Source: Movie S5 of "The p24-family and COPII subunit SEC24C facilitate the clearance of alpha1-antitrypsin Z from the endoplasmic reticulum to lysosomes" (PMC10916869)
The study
The authors express tagged alpha-1-antitrypsin Z (ATZ), a misfolding mutant of a protein made in the endoplasmic reticulum (ER), in cultured cells. They ask how cells deal with it and whether p24-family membrane proteins, which bind the COPII coat, are involved.

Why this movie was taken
To follow ATZ and a p24-family protein together in living cells. Normal rat kidney (NRK) cells co-express ATZ-Venus (green), Cerulean-TMED9 (gray; a p24-family member) and LAMP1-mCherry (red; lysosome marker). They are treated with 250 nM bafilomycin A1, a vacuolar-type ATPase inhibitor. Spinning disk confocal, one merged panel, clock in minutes, 0 to 720 min in 49 frames (about 15 min apart). Scale not given. The file's caption and order point to TMED9; a companion NRK movie with the same colours uses Cerulean-TMP21 instead and cannot be fully excluded.

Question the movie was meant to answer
Where are ATZ and the p24-family protein relative to each other and to LAMP1-marked structures, and does this change over 12 h?

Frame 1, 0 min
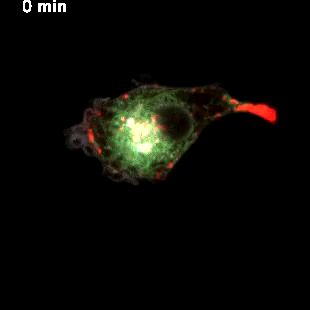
A single NRK cell is carrying a heavy load of misfolded ATZ through its early secretory pathway. Normally the ER folds alpha-1-antitrypsin, COPII carriers take it to the Golgi, and the cell secretes it. The Z mutant folds poorly and polymerises, so much of it stays in the ER or is degraded. TMED9, a p24-family protein, cycles between ER and Golgi and binds COPII through its cytosolic tail, so it could help sort such cargo. LAMP1 marks lysosomes and late endosomes. Bafilomycin blocks their acidification, so ATZ arriving there should be degraded less and become easier to see.

At the start, ATZ-Venus fills a mesh through the cytoplasm and around the dark nucleus, as expected for ER. It is most concentrated beside the nucleus, where TMED9 and LAMP1 signals overlap with it, probably in the crowded Golgi and perinuclear lysosome region. The signal is near saturation there, so overlap does not prove shared compartments. Other LAMP1 structures lie near the cell edge with little obvious ATZ, and LAMP1 is very strong in the cell's tapering process, perhaps packed lysosomes. Faint TMED9 outlines the ruffled margin, suggesting that some of the expressed protein reaches the plasma membrane.

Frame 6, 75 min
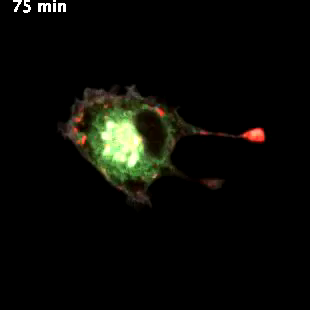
The cell is gathering more ATZ beside the nucleus. The patchy concentration seen at the start has more than doubled in area into a compact, lobed cluster, most distinctly lobed from 60 min, while the surrounding ER mesh still carries ATZ. TMED9 is concentrated in the same cluster, well above its level in the mesh. LAMP1 contributes mainly in the core, and many peripheral LAMP1 structures still show little ATZ. That fits ATZ and TMED9 building up together in Golgi-area or ER-exit compartments, with some ATZ perhaps held undegraded in bafilomycin-neutralised lysosomes. ATZ is near saturation there, which limits any firm choice, and a change in cell height or focus could also brighten the cluster.

LAMP1 structures keep rearranging in the long process: at 60 min they form a beaded row, supporting packed lysosomes, and by 75 min most sit in its swollen tip beyond a thin neck. TMED9-lined ruffles keep remodelling, and a second thin process now visibly links the cell to an outlying patch, perhaps an adhesion left as the edge retracted.

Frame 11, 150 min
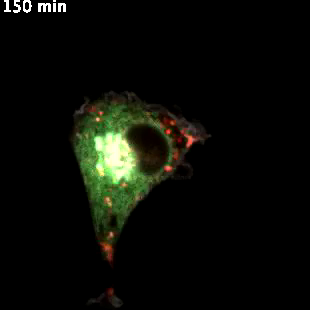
The cell is changing its axis while its ATZ store stays put. From 90 min a TMED9-lined ruffle pushes out at a new site, about a quarter turn from the old process, and broadens into a wedge. ATZ-bearing ER fills the wedge by 135 to 150 min, probably drawn in along microtubules. Meanwhile the old process shortens, most sharply by 105 min and again by 150 min. Its packed LAMP1 structures end up as separate spots beside the nucleus, so they were probably carried home rather than shed. The second process's outlying patch lost its visible link by 90 min and was gone by 105, fitting a retracting adhesion.

The perinuclear ATZ cluster holds its lobed form but does not clearly keep enlarging. Its persistence through this reshaping makes a passing focus change less likely. About two thirds of LAMP1 spots remain ATZ-poor, and they show little TMED9 either; the few paler ones near the cluster and in the wedge probably hold both. Bafilomycin has therefore not visibly filled most lysosomes with ATZ so far.

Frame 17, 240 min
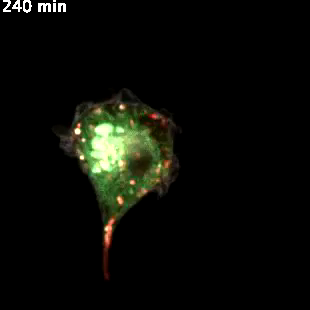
The cell now seems to be delivering ATZ to its lysosomes. From 195 to 210 min, small puncta of mixed signal appear beyond the perinuclear cluster, and by 240 min several bright ones lie along the cell edge, where LAMP1 spots had mostly been ATZ-poor. LAMP1 compartments are gaining ATZ, and TMED9 rises with it in the same spots. That fits bafilomycin slowing degradation of material that arrives, as reported for ATZ in LAMP1 endolysosomes of mouse fibroblasts [PMC12578312], but without an untreated cell the drug's role here is inferred. About half the spots are still ATZ-poor, so loading is uneven.

The ATZ cluster resolves into rounded globules, clearest at 240 min, perhaps swollen Golgi-area, ER-derived or lysosomal compartments. ATZ haze over the nucleus from 225 min suggests the optical section now cuts ER above or below it, so globule size is uncertain.

The wedge did not hold: its TMED9-lined tip patch is gone by 225 min. ATZ-bearing ER then withdraws, leaving a thin tail packed with LAMP1 structures.

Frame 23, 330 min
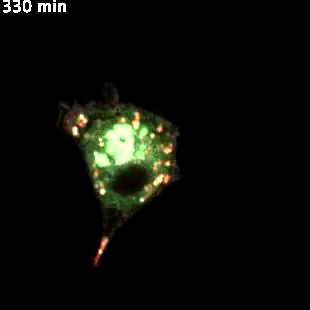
The cell is loading ATZ into more of its LAMP1 compartments. Mixed-signal puncta become more numerous and brighter along the edge and around the nucleus, and few LAMP1-only spots remain by 330 min: about a quarter are now ATZ-poor, against a half in the previous interval. Many sit in clumps, perhaps clustered or swollen endolysosomes. This strengthens the case for ATZ arriving and persisting under bafilomycin. TMED9 rises in the same puncta and tracks ATZ from one to the next, so the two probably reach these compartments together, but TMED9 could also be retained there on its own account.

The perinuclear globules give way to a broader, smoother mass with separate satellites from 300 min, perhaps through fusion or close packing, though saturation could hide boundaries. They remain large when the nucleus is sharply sectioned, so focus alone does not explain them. The nucleus shifts toward the tail, leaving the ATZ store on its opposite side.

The tail withdraws fastest by 270 min, then a shorter one extends from the same corner between 315 and 330 min, carrying LAMP1 structures but little ER ATZ.

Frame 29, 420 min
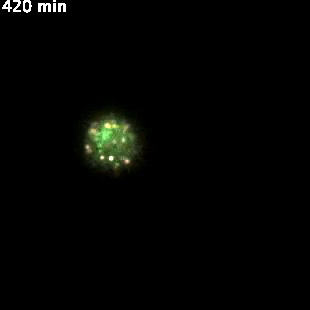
The cell is letting go of its attachments and rounding up. It first withdraws the LAMP1-filled tail, abruptly between 360 and 375 min, and becomes spindle-shaped with LAMP1 puncta gathered toward both points, most at one of them. It then loses both points between 390 and 405 min and is a small sphere by 420 min. Mitotic rounding fits this speed, but detachment or death under ATZ load and bafilomycin is equally possible: neither chromosomes nor clear blebs are visible. Two daughters, respreading or fragmentation would tell these apart.

The ATZ mass separates into distinct lobes at 345 to 360 min, so its earlier smoothness was probably close packing, not fusion. Its later dimming and apparent break-up coincide with rounding. The dark nucleus hazes over from 375 min and is no longer distinct at 405, but the fixed section probably now cuts a different level of a taller cell, so neither ATZ loss nor nuclear envelope breakdown can be inferred. Mixed ATZ–LAMP1 puncta, most with clear TMED9, persist in the sphere, so lysosomal loading outlasts the shape change.

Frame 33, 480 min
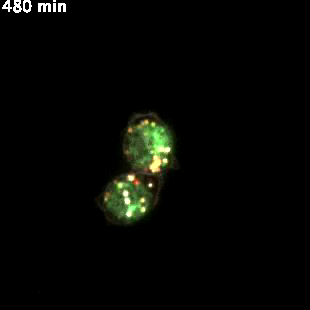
The cell was rounding for mitosis: it stays a sphere through 450 min and is two similar-sized daughters by 465. Anaphase and furrowing fell between frames. This settles the earlier question against death or simple detachment, so neither the ATZ load nor bafilomycin has blocked division. A faint link at 465 min is probably the intercellular bridge. By 480 both daughters extend thin TMED9-lined margins, so respreading has begun.

The daughters appear to inherit ATZ unequally. The compact ATZ mass, gathered on one side of the mother by 450 min, goes largely to one daughter, while the other shows mostly haze and, by 480, a small patch. A single optical section could exaggerate this.

Both receive mixed ATZ–LAMP1 puncta, many with strong TMED9 signal, so loaded compartments survive division. Some clump on the sides facing the sister, perhaps drawn along bridge-associated microtubules. A LAMP1-only spot shows that loading remains uneven.

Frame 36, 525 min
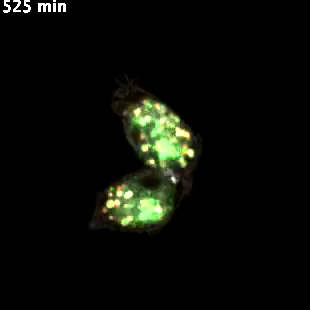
The daughters are re-entering interphase and rebuilding their polarised secretory layout. One flattens and widens by 495 min, while its sister lags until 510. Both push out TMED9-lined ruffles, and by 525 they are elongated but still adjacent. A dark nuclear region excluding ATZ is clear in the later-spreading daughter.

That daughter's small ATZ patch becomes a band by 495 min and a large, lobed mass beside the nucleus by 510. This weakens the earlier reading of unequal inheritance: much of its ATZ was probably dispersed or out of section. Golgi and ER-exit reassembly after mitosis could regather it, though flattening also brings more of the cell into focus.

Mixed ATZ–LAMP1 puncta look more numerous and spread away from the sister-facing side, consistent with microtubule reorganisation. A few LAMP1-rich spots still contain little ATZ. At the contact, a TMED9-rich patch appears by 525 min with little ATZ or LAMP1, perhaps overlapping plasma membranes or a bridge remnant; TMED9 therefore does not always accompany ATZ.

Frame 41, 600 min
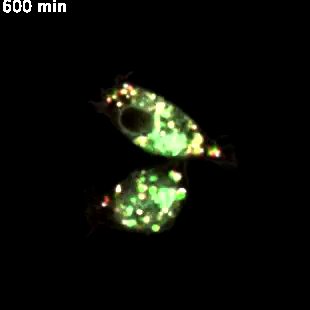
The daughters are separating and polarising as interphase cells, each keeping a large ATZ store and many loaded lysosomes. They remain in broad contact through 555 min, when a few loaded puncta lie in the angle between them, and a gap runs along most of the contact by 570, perhaps as each cell pulls away. The bright TMED9-rich contact patch has already gone by 540, so it was transient.

The earlier-spreading daughter elongates and pushes a new process from one end by 570. Mixed ATZ–LAMP1 puncta gather at its base, then enter it by 585, probably along microtubules. Its ATZ mass stays beside the nucleus, whose pale rim probably reflects TMED9 and some ATZ in the nuclear envelope, which is continuous with ER.

The sister narrows by 600 and its nucleus leaves the section, so its scattered ATZ globules may partly reflect a different level. Several show little LAMP1, fitting pre-lysosomal compartments. In the process, ATZ and LAMP1 appear side by side, but movement between channel exposures could separate them.

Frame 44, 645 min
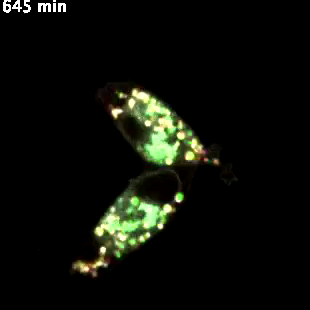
The later-spreading sister now polarises like the other daughter, with its nucleus at the rear and loaded lysosomes at the front. Its nucleus returns to the section by 615 min, pressed toward the other cell, while mixed ATZ–LAMP1 puncta gather on the far side. They line a new process by 630 and pack its irregular tip by 645 as the cell body elongates behind it, probably by outward transport along microtubules.

Its ATZ globules remain separate at 615 min with the nucleus in view, so the scattering at 600 was not just a focus effect. They then form a curved perinuclear band, probably by close packing. A few ATZ-rich globules still show little LAMP1, so not all ATZ has reached lysosomes.

The earlier-spreading daughter's process thins by 645 min, and most puncta crowded at its base spread back along the cell edge. Separation has stalled: the two cells still abut at the sister's nuclear end.

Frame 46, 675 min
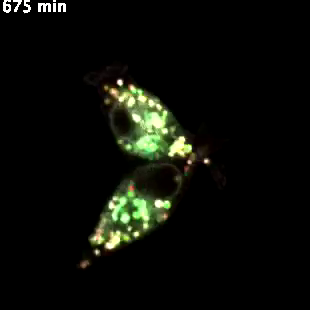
The daughters are redistributing their loaded lysosomes as their processes remodel, in opposite directions. The later-spreading sister draws most mixed ATZ–LAMP1 puncta out of its tip into a dense clump at the process base by 660 min. By 675 they spread across that end of the cell body, leaving a thin tail with a few LAMP1-rich spots. Inward dynein transport or simple retraction could do this. The "front" I described at 645 min was therefore not a stable leading edge.

The other daughter regathers puncta at its process base, compactly by 675 min, while a TMED9-lined ruffle expands at its opposite end with little ATZ.

The sister's perinuclear ATZ band resolves into rounded globules, supporting close packing rather than fusion. Many still show little LAMP1, and a LAMP1-rich spot beside the nucleus carries little ATZ, so lysosomal loading remains incomplete and uneven. The cells still abut.

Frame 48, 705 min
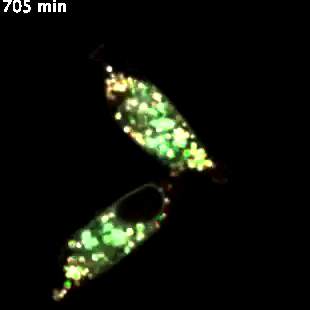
The daughters resume separating, ending the stall noted at 645 min. A gap opens along the sister's nuclear end by 690 min and widens by 705 as she elongates away. Faint LAMP1-bearing material still lies between them, perhaps a retraction strand or overlapping processes.

Loaded lysosomes keep moving with the processes. The earlier-spreading daughter strings mixed ATZ–LAMP1 puncta into her process at 690 min, then regathers them at its base by 705 as the process shortens. Her opposite TMED9-lined ruffle becomes spiky, then a narrow tip with puncta crowded behind it, so it was not a stable front. The sister packs puncta at her tail base and sends several into the tail.

Her ATZ globules group into two clusters by 690 min and keep that arrangement. They carry strong TMED9 signal with little LAMP1, so TMED9 accompanies ATZ outside lysosomes too, probably in a pre-lysosomal compartment. The other daughter's ATZ mass separates into globules, but her nucleus leaves the section, so a changed level may contribute.

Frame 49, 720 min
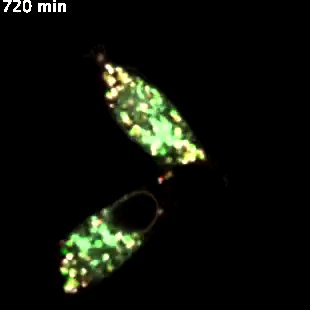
The daughters finish the movie as nearly separate cells, still holding ATZ in two pools. The gap at the sister's nuclear end widens as she withdraws, and the faint LAMP1 material between them gives way to a few LAMP1-bearing spots near the other daughter, probably in a thin strand or retraction remnant. The sister retracts her tail, and its puncta rejoin the rounded end of her body, so its lysosomes were probably carried home. The other daughter's process also fades, leaving loaded puncta at its base.

The sister's two ATZ clusters spread into an irregular perinuclear band and the other daughter's globules close into a lobed mass, again fitting reversible packing, though focus may contribute.

Over 12 h, ATZ has gone from sparing most LAMP1 structures, about two thirds of them ATZ-poor in the first 3 h, to occupying most, with roughly one in eight still ATZ-poor in the last 2 h, while a large pool remains with little LAMP1. TMED9 accompanies ATZ in both pools and faintly marks the nuclear envelope. Whether it carries ATZ there, and how far bafilomycin preserves it, remain inferred without an untreated or TMED9-depleted cell.

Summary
ATZ is made in the ER, and its misfolding slows secretion. TMED9 cycles between ER and Golgi, LAMP1 marks lysosomes, and bafilomycin should slow breakdown of ATZ that reaches them. At 0 min one NRK cell holds ATZ in an ER mesh and a juxtanuclear concentration, while most peripheral LAMP1 structures contain little. The concentration becomes a lobed cluster rich in both ATZ and TMED9 by 75 min and distinct globules by 240. Mixed ATZ–LAMP1 puncta appear from 195 to 210 min and multiply through 330, gaining TMED9 as they gain ATZ. The cell rounds by 420 min and is two daughters by 465, both inheriting loaded puncta. They respread, and by 510 the later-spreading daughter has regathered a large ATZ mass. From 570 to 720 min the daughters elongate and separate, with stalls, while loaded lysosomes move into and out of their processes. At the end both cells hold many ATZ-loaded LAMP1 compartments and a large perinuclear ATZ pool with little LAMP1.

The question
The movie largely answers this. ATZ's relation to LAMP1 clearly changes: about two thirds of LAMP1 spots are ATZ-poor up to 180 min, half at 195 to 255, about a quarter at 270 to 330 and roughly one in eight after 615. TMED9 follows ATZ. It is strong in the perinuclear globules, which show little LAMP1, and rises over the same hours in the LAMP1 spots that gain ATZ; ATZ saturation cannot mimic this, because TMED9's gray can be separated from the other two signals, though compression blurs single puncta. Some TMED9 lies apart from ATZ, in ruffles (0, 240 min), and it also marks the nuclear rim (645, 720 min). So ATZ and TMED9 occupy at least two pools together, but co-arrival does not show that TMED9 carries ATZ. Companion bafilomycin-treated cells point the same way: with the related protein TMP21, LAMP1 spots load similarly; with 3-methyladenine they stay mostly ATZ-poor at 12 h; and in a TMED9-knockdown cell dextran-filled lysosomes stay ATZ-poor while ATZ accumulates elsewhere. These are single cells, and none was left without bafilomycin, so the drug's effect is inferred. In mouse fibroblasts, ATZ reaches LAMP1 endolysosomes from ER subdomains or ER-derived vesicles and accumulates there under bafilomycin [PMC12578312].

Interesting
1. ATZ accumulates in compartments while the ER mesh stays about level. The share of displayed ATZ signal in bright compartments rises from about 45% at 0 min to nearly 70% at 720, yet the cytoplasm between them is no dimmer than at the start. New ATZ may keep refilling the ER as export or concentration removes it. In other cells ATZ polymers form inclusions of ER origin [PMC5102109], so the globules low in LAMP1 may be ER-derived. Confidence is moderate, because saturation and focus contribute. ATZ pulse-chase with ER, ER-exit-site and Golgi markers would test this.

2. The ATZ mass disperses around mitosis and regathers within about 45 min of division being visible (465 to 510 min). The globules may depend on Golgi or ER-exit organisation rather than being solid aggregates. Confidence is low to moderate, because the section level also changes as cells round and flatten. Golgi and COPII markers, FRAP and three-dimensional imaging through division would help.

3. Lysosomes repeatedly pack into thin processes and return (0, 240, 645 to 720 min), whether ATZ-poor or loaded. Their transport may follow cell polarity rather than cargo. I am confident in the movement, not its cause. Kinesin or dynein inhibition and untreated or ATZ-free cells would test it.

